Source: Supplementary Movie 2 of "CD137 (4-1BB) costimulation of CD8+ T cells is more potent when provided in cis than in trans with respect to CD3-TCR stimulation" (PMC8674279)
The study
The authors compare CD137 (4-1BB) costimulation of CD8+ T cells given on the same cell or bead that engages CD3 (cis) or on a separate one (trans).

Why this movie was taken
It films T cell contacts with tumour cells in both arrangements. Human CD8+ T cells (CMRA, red) are with HCT116 colorectal carcinoma cells in microwells, with CD3-EpCAM and 5T4-CD137 bispecific antibodies. Cis: wild-type HCT116 carrying both EpCAM and 5T4, labelled with CMFDA plus CellTracker Deep Red (turquoise). Trans: a mix of two CRISPR-silenced variants, one green, one blue; the movie description gives 5T4-EpCAM+ as blue and 5T4+EpCAM- as green, but the Methods suggest the reverse. A title card announces the cis part; the last frame, with separate green and blue cells, is presumably trans. Live confocal, stacks about 20 µm deep, stated as every 3 min for 2 h; the printed clock ends at 0d00:02:01, which does not fit this. Scale bar 10 µm.

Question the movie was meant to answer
How often, and for how long, do T cells contact tumour cells in each condition?

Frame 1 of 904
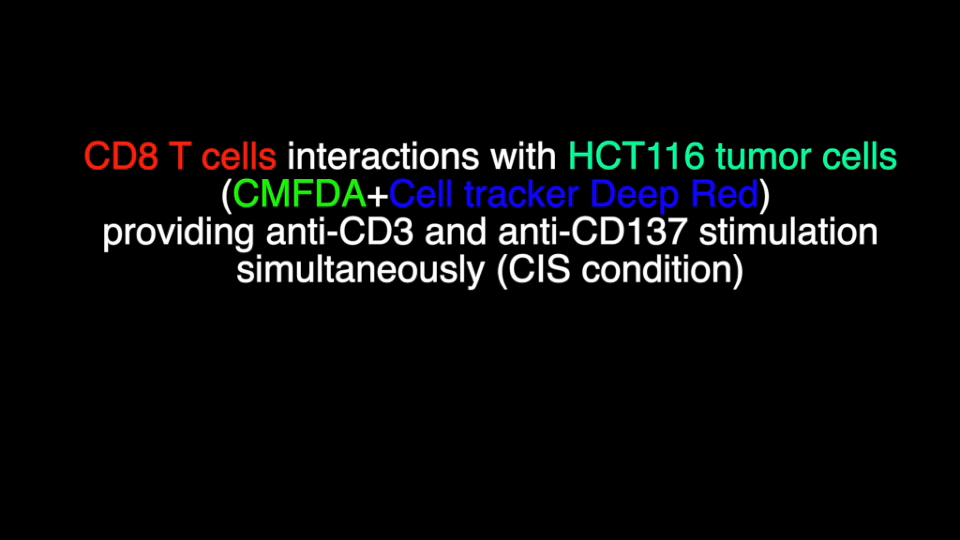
CD8+ T cells kill a target after their T cell receptor-CD3 complex is engaged and the contact matures into an immunological synapse, where adhesion holds the pair together and cytotoxic granules are delivered. Here bispecific antibodies replace peptide-MHC recognition: one bridges CD3 to EpCAM on HCT116 carcinoma cells (signal 1), the other bridges CD137 to 5T4 and clusters it. CD137 is a TNF-receptor family member that, in other work, signals through TRAF adaptors to NF-κB and supports survival, proliferation and cytokine production. Resting CD8+ T cells carry little of it and raise it over hours after CD3 triggering, so how much these cells display depends on their prior activation, which the card does not give.

The title card announces the cis arrangement, in which every wild-type HCT116 cell carries both EpCAM and 5T4, so a single contact can deliver both signals. In trans, a T cell would have to touch two different tumour cells, together or in turn, making motility and contact duration potentially limiting. The cell dyes report identity and position, not signalling, so the movie can score contacts but not CD137 activation directly.

No cells are shown yet, so the state of the T cells and any contacts remain unknown.

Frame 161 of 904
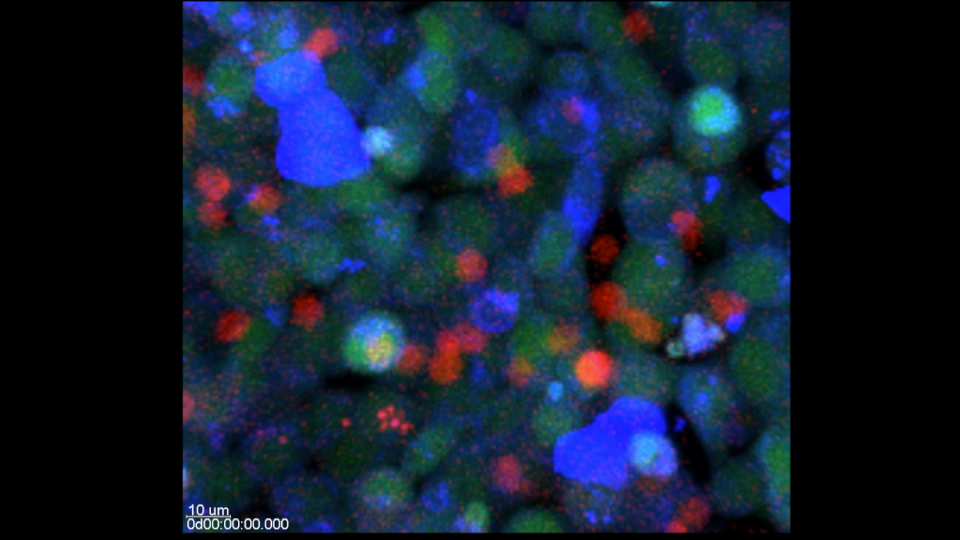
At the start of the cis recording, the CD8+ T cells lie among a nearly confluent layer of HCT116 cells, so tumour antigen is within reach of almost every T cell and little searching is needed for a first contact. The CMRA-labelled T cells, about 8 µm across against roughly 15 µm for many carcinoma cells, are mostly round. They sit against tumour cells or in the gaps between them, some in small groups. Without movement, a synapse cannot be told from passive crowding, and overlap through the 20 µm depth can mimic touching.

Dye content varies widely between tumour cells; a few are intense for Deep Red with little CMFDA, probably from uneven loading or lost membrane integrity rather than different antigen expression. One lobulated tumour-cell remnant beside a T cell resembles apoptotic blebbing, and a cluster of CMRA-positive specks may be a fragmented T cell. Both are present at time zero, so neither can be credited to killing seen here.

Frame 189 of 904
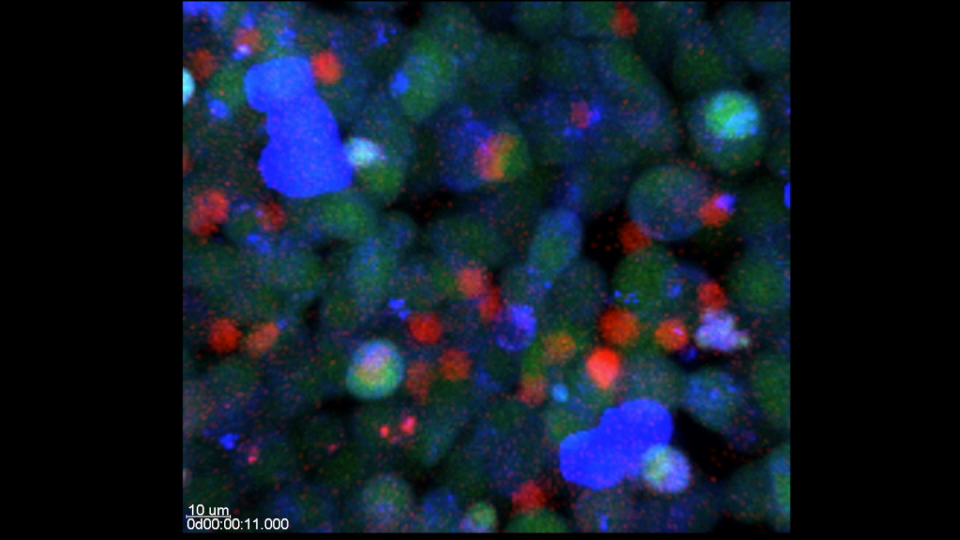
The CD8+ T cells are alive and scanning, combining short-range crawling with persistent attachment, as expected where every neighbour carries both EpCAM and 5T4. One T cell near the blebbed remnant appears to reach it, overlap it, then pull back to the adjacent carcinoma cell, elongating before rounding again, a likely brief probing contact. By contrast, its neighbour stays against that same carcinoma cell throughout, a better candidate for a stable, bispecific-supported synapse. The brightest CMRA-labelled cell barely travels but goes from round to flattened to tapered, probably through actin remodelling against a contact that holds it. Another slides around a large tumour cell, later overlapping a Deep Red-rich speck; debris, membrane uptake or depth overlap could explain this.

Displacements approaching 10 µm between views are implausible at the printed seconds, which may stand for minutes. I see no clear new tumour-cell blebbing, so attachment has not yet produced visible killing, and CD137 signalling remains unread.

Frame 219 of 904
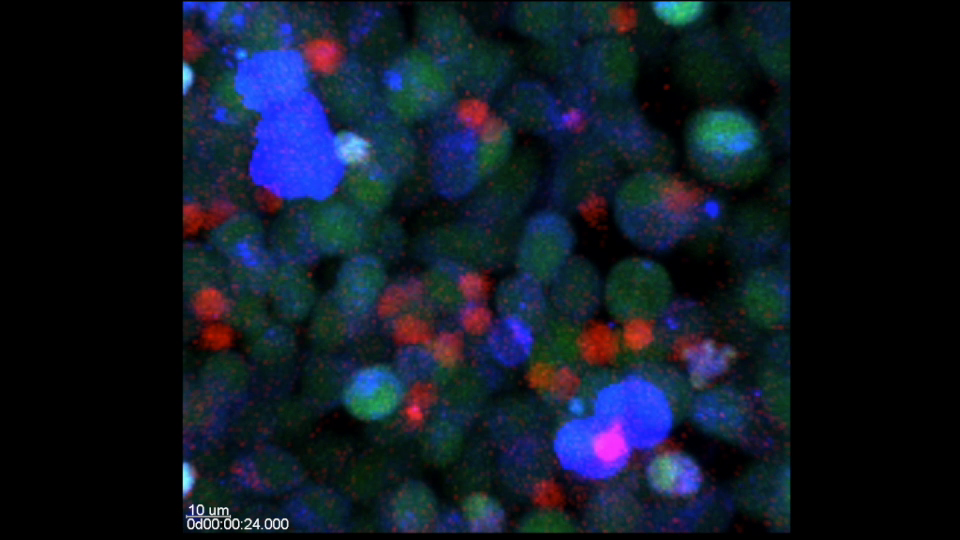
The CD8+ T cells are switching partners more than they are settling. The brightest CMRA-labelled cell, which I had read as held by its contact, first stays put, then crawls toward the intensely Deep Red carcinoma cells, overlaps their edge for several views, and ends tapered across them, about 15 µm from its start. The projection cannot say whether it lies on top of them or is wedged between them.

Another T cell leaves a rounded tumour cell that stays intact, again a contact without visible killing. The T cell sliding round the large carcinoma cell moves over it and leaves the Deep Red-rich speck behind, so debris or depth overlap now looks likelier than membrane uptake.

By contrast, two T cells beside the blebbed remnant draw together and remain paired against the same carcinoma cells. Short and longer contacts thus coexist in cis. Perhaps the departing T cells formed motile, kinapse-like contacts, or received too little CD3 signal to stop; nothing here measures either.

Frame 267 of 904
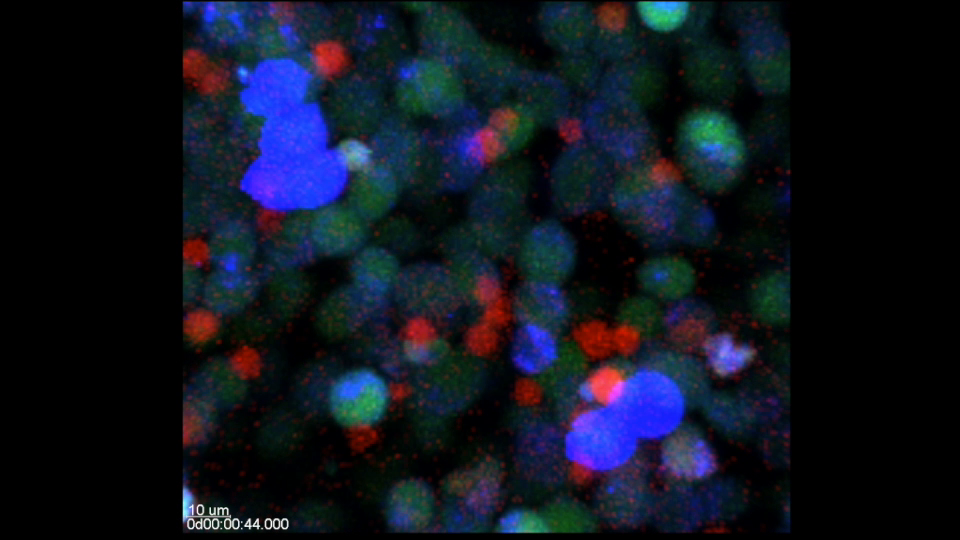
The carcinoma layer is still proliferating while T cells scan it, yet gaps are opening in it. A rounded tumour cell just above the paired T cells elongates, pinches into a dumbbell and separates into two smaller CMFDA-positive bodies along that axis, the upper one briefly flattened. This is very probably anaphase and cytokinesis of a mitotically rounded cell, with no blebbing to suggest death. It takes three or four images. Each recording holds 121 images, so they are about 1 min apart if it lasted 2 h, or 3 min apart if it lasted 6 h; either pace suits division.

Elsewhere dim carcinoma cells fade, and the cell-free area grows from roughly 8% to 18% of the field. Retraction, detachment or death would do this, but so would the imaged depth drifting off the lower cells.

The brightest CMRA-labelled T cell rounds up, backs off the Deep Red-rich cells over several views, and ends at their edge. It carries no obvious Deep Red away and leaves both cells intact, so this was prolonged contact without visible killing. The T cells beside the blebbed remnant part slightly and rejoin, and several others gather in a chain along adjacent tumour cells. Long dwell times need not mean immobile synapses: on anti-CD3 spots, naive CD8 T cells kept motile contacts for hours (PMC5775504).

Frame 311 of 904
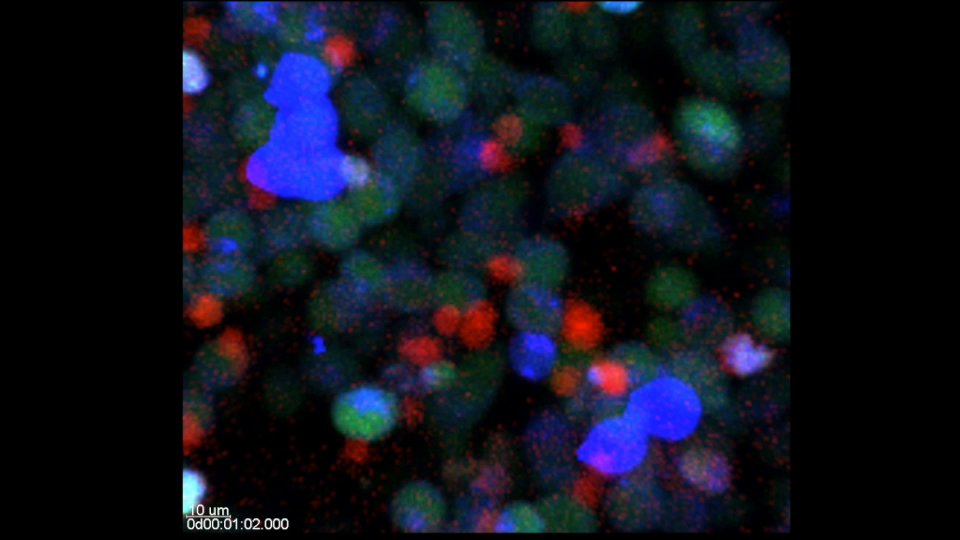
The CD8+ T cells keep re-contacting nearby targets, so leaving a target does not end the encounter. The brightest CMRA-labelled T cell moves about a cell diameter away from the Deep Red-rich pair, returns to overlap one cell, then withdraws again while both targets stay intact. A small dye-positive speck moves only about 4 µm as the T cell passes from one side of it to the other, so it is probably debris rather than captured membrane. Depth overlap could mimic the touch.

One of the paired T cells elongates and swings round its partner until the two can no longer be separated. The chain of T cells loosens as one member stretches along a tumour cell, rounds up over it and slips to its edge. Such shape cycles fit amoeboid, actomyosin-driven crawling, and probably kinapse-like rather than arrested contacts.

The two presumed daughters persist without blebbing, the lower one small and dim. I see no clear new killing, although cells keep fading from the layer. Contact without death is not unusual: in other solid-tumour cultures, cytotoxic T cells often fail to kill in a single pairing, and damage from several visits adds up (PMC8410835).

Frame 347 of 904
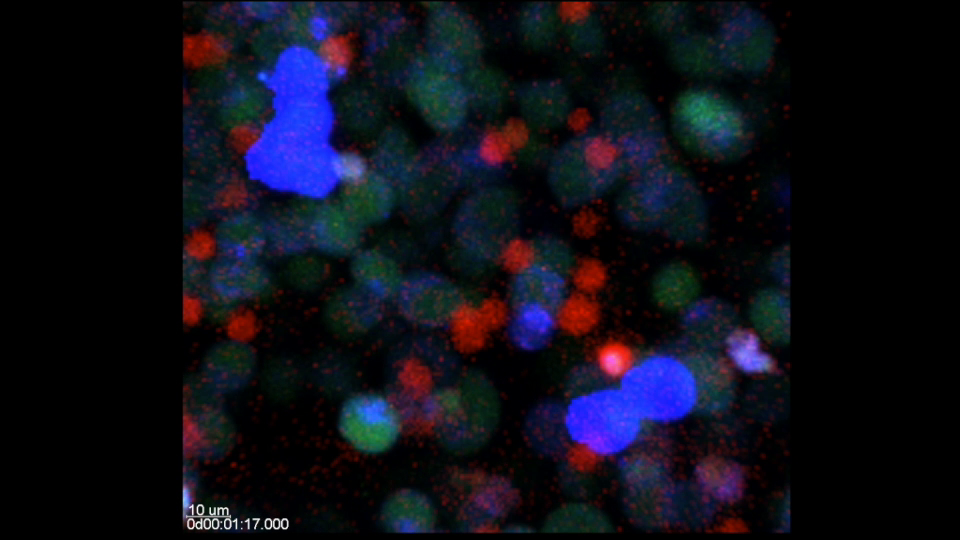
The cis T cells mix anchored contacts with crawling. One stays on the same tumour cell throughout, and another keeps touching the lower Deep Red-rich carcinoma cell, whose pointed end rounds up without blebbing. That may be ordinary retraction, mitotic rounding or early stress, not evidence of a lethal hit. Meanwhile a T cell crosses about 10 µm onto a large carcinoma cell and rounds up, while a dim one slides along a Deep Red-positive cell, overlaps it and disappears, probably beneath a neighbour or out of the imaged depth.

Beside that cell, one apparent T cell becomes two-lobed, reunites, then resolves into two, more likely stacked cells separating than division.

The brightest T cell settles over the dye-positive speck, which ends over its centre. Both shift about 5 µm, but the speck had drifted about as far while the T cell was well away from it, so it more likely lies on the tumour layer than on or in the T cell. Trogocytosis is not shown.

The smaller, lower daughter shrinks and fades from view while its sister stays round. It may have dropped out of the imaged depth or died; no T cell is seen attacking it. No clear killing appears.

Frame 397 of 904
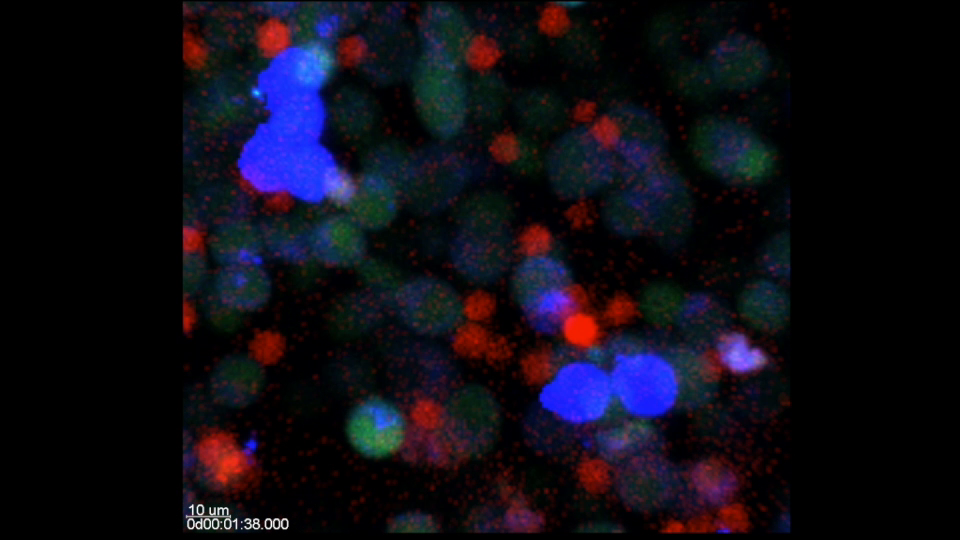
The cis T cells continue to exchange partners, and contacts of different length now coexist on one target. The two T cells beside the Deep Red-containing tumour cell draw together, then part: one settles against that cell and overlaps it, while the other moves away, elongating and rounding again. Another T cell stays at the tumour cell's opposite end throughout, the more likely stable synapse.

The brightest CMRA-labelled T cell slides off the dye-positive speck, which lies at its edge for several views and then about 7 µm away as the T cell crawls onto the contact between that tumour cell and the newly settled T cell. Debris or a shed tumour fragment lying on the layer remains the simplest reading; nothing shows it being carried.

Elsewhere, a T cell crosses the top of the large Deep Red-rich mass, about 13 µm in three or four images, then stops on the opposite flank and stays. Another lies over the lower of the Deep Red-rich pair for most of the interval. The pair separate but stay intact.

A CMFDA-rich carcinoma cell loses about half its dye in some ten images with no T cell visibly touching it, while most carcinoma cells fade by under a tenth. A leaking membrane or movement out of the imaged depth could explain it, but not a visible T cell hit.

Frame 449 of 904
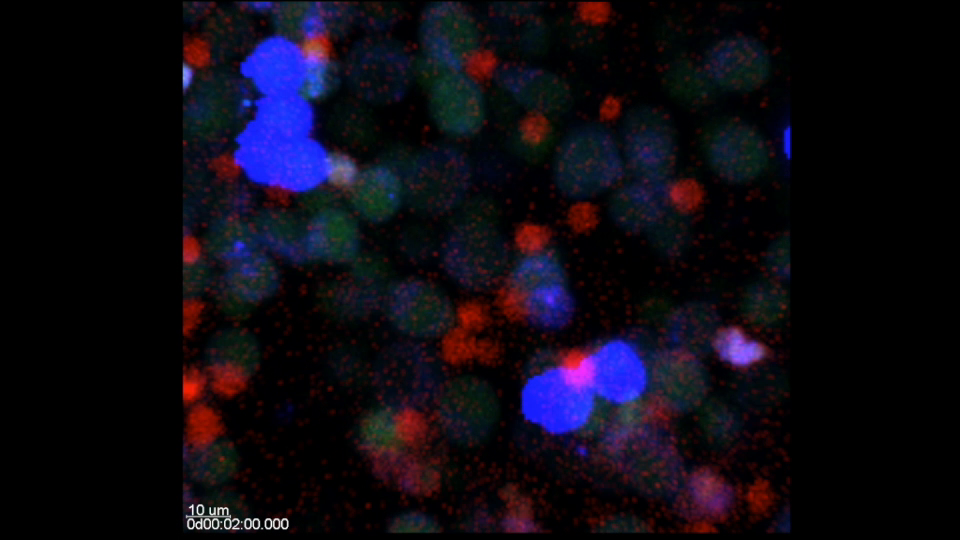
A carcinoma cell with a T cell beside it now loses dye as the cis recording nears its printed end. This CMFDA-rich cell, intact until now, falls by about 40% in both dyes within roughly ten images and shrinks from about 11 to 9.5 µm as the T cell moves up against it, while the typical carcinoma cell keeps its brightness. Cytosolic dye leaking through a failing membrane would fit a lytic hit. However, I see no blebbing, and another CMFDA-rich cell fades by the same fraction in the same stretch with no T cell on it. About a third of the field is now cell-free, so loss from the imaged depth is at least as likely as killing.

Serial contact continues elsewhere. The brightest CMRA-labelled T cell leaves its partners, briefly stretches beside another T cell, rounds up and returns to wedge between the Deep Red-rich pair, which stay intact. The T cell I called "settled" crosses its tumour cell to the opposite flank, so that contact is mobile, while the one at the upper end remains anchored. Another crosses a tumour cluster, roughly 24 µm in 21 images, near 1 µm/min if the recording lasted 2 h and a third of that if it lasted 6 h.

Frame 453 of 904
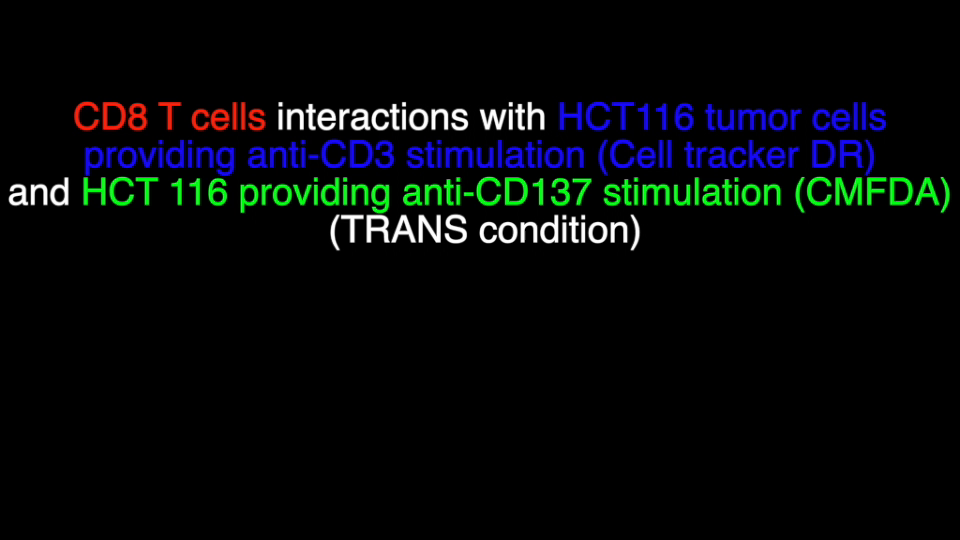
The comparison now moves to trans, where the two signals sit on different tumour cells. The cis recording ends with no further movement: the brightest CMRA-labelled T cell is still wedged between the intact Deep Red-rich pair, and the dimmed carcinoma cell remains an unresolved candidate for killing.

The new card assigns CD3 stimulation to the Deep Red HCT116 cells (EpCAM-positive) and CD137 stimulation to the CMFDA cells (5T4-positive). That agrees with the movie description but not with the Methods, so I will use it provisionally.

With that assignment, only Deep Red cells should trigger the T cell receptor complex, the usual source of the stop signal and directed granule release. CMFDA cells should cluster CD137 without CD3 engagement, so contacts with them may be looser unless ordinary adhesion holds them. A T cell could receive both signals by bridging two cells or visiting them in turn. No trans cells are visible yet, so these remain predictions.

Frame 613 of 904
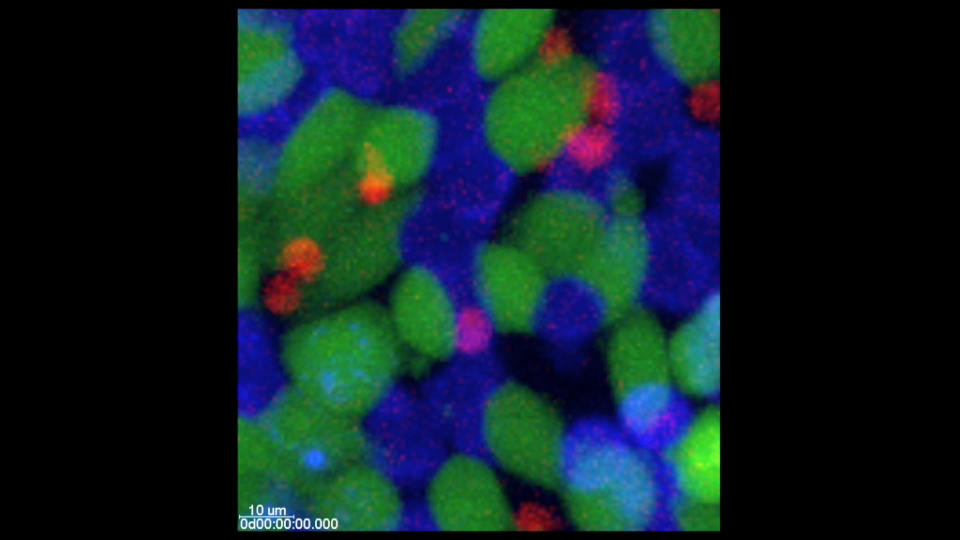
At the start of the trans recording, the two HCT116 variants form a closely mixed layer, so most T cells have a possible CD3-engaging and CD137-engaging cell within about one cell diameter. Trans signalling therefore needs little travel here. One CMRA-labelled T cell is lodged between a CMFDA cell and Deep Red cells, and two more sit where a CMFDA cell borders the Deep Red sheet. All three could bridge both signals, though their mixed CMRA and Deep Red signal may only be depth overlap.

Other T cells lie over CMFDA cells: two touch each other on a large, dim one, while another has a tapered extension, suggesting polarised crawling. On the card's assignment these would mainly meet CD137 ligation without CD3, unless Deep Red cells lie beneath.

Deep Red specks in one CMFDA cell are probably debris taken up or lying on it; larger two-dye patches suggest stacked cells. Contact duration and killing cannot be judged from this time-zero view.

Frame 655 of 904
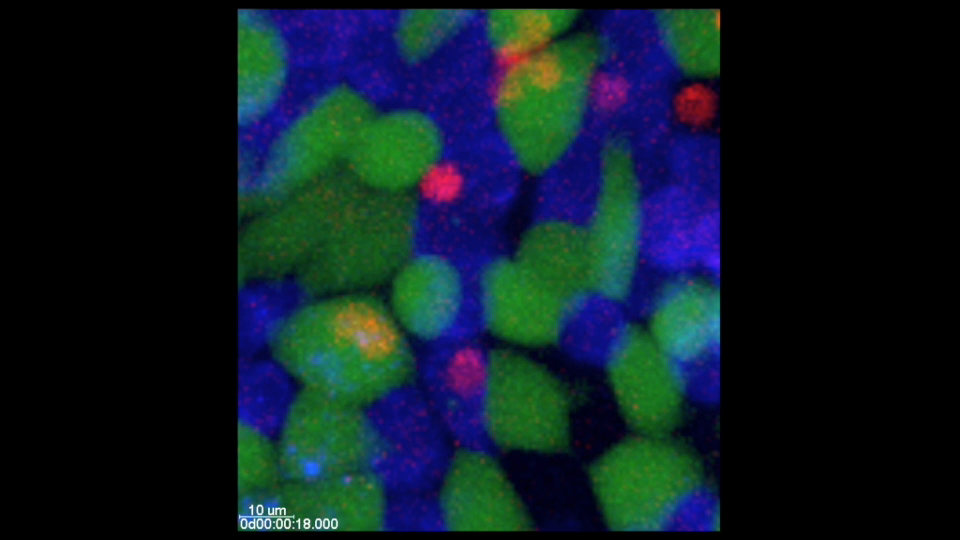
In trans, the CD8+ T cells move between the two signal partners by short crawls, and some probably touch both at once. The tapered T cell rounds up over its CMFDA cell, then slides off and stops at that cell's border with the Deep Red sheet, where it could receive CD137 and CD3 signals in turn or together. The lodged T cell stays over Deep Red cells while trading one CMFDA neighbour for another about 7 µm away, consistent with a CD3-supported contact, though crowding could also hold it there. The two touching T cells travel as a pair, roughly 15 µm, onto the speckled CMFDA cell, so missing CD3 antigen does not prevent prolonged CMFDA overlap. Others regroup over neighbouring CMFDA cells.

The bright two-dye cluster vanishes abruptly, exposing an intact CMFDA cell. This supports stacking and suggests that loosely attached, perhaps dying, cells detached; no T cell is seen attacking them, so this is not evidence of killing.

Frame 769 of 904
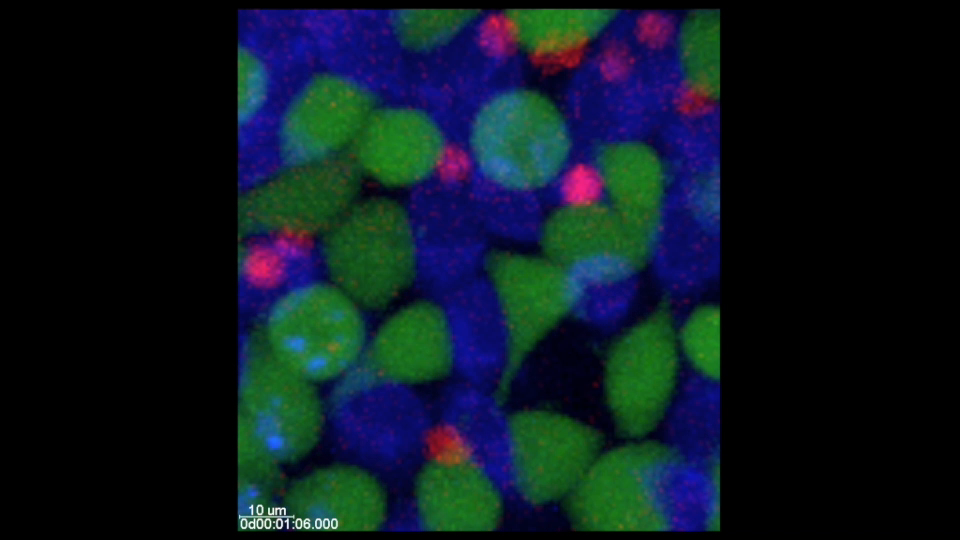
Trans T cells are exchanging signal partners repeatedly, with CD3 and CD137 contacts overlapping or alternating rather than one lasting bridge. The T cell that had stopped at a CMFDA border leaves for the Deep Red sheet, about 16 µm away, stays mostly round there, and ends touching both types. Another crosses Deep Red cells from the upper group and takes its vacated border.

The lodged T cell was less anchored than I suggested: it moves along its CMFDA neighbour into a gap, returns, then travels to another Deep Red-CMFDA junction and remains for several views, a plausible place to receive both signals. The touching pair leaves the speckled CMFDA cell together, so adhesion between T cells or shared guidance may outlast a tumour contact.

That speckled cell and another CMFDA cell, both previously overlapped by T cells, round up and stay intact. Mitotic rounding or early stress could explain this; without blebbing or clear dye loss, it is not evidence of killing.

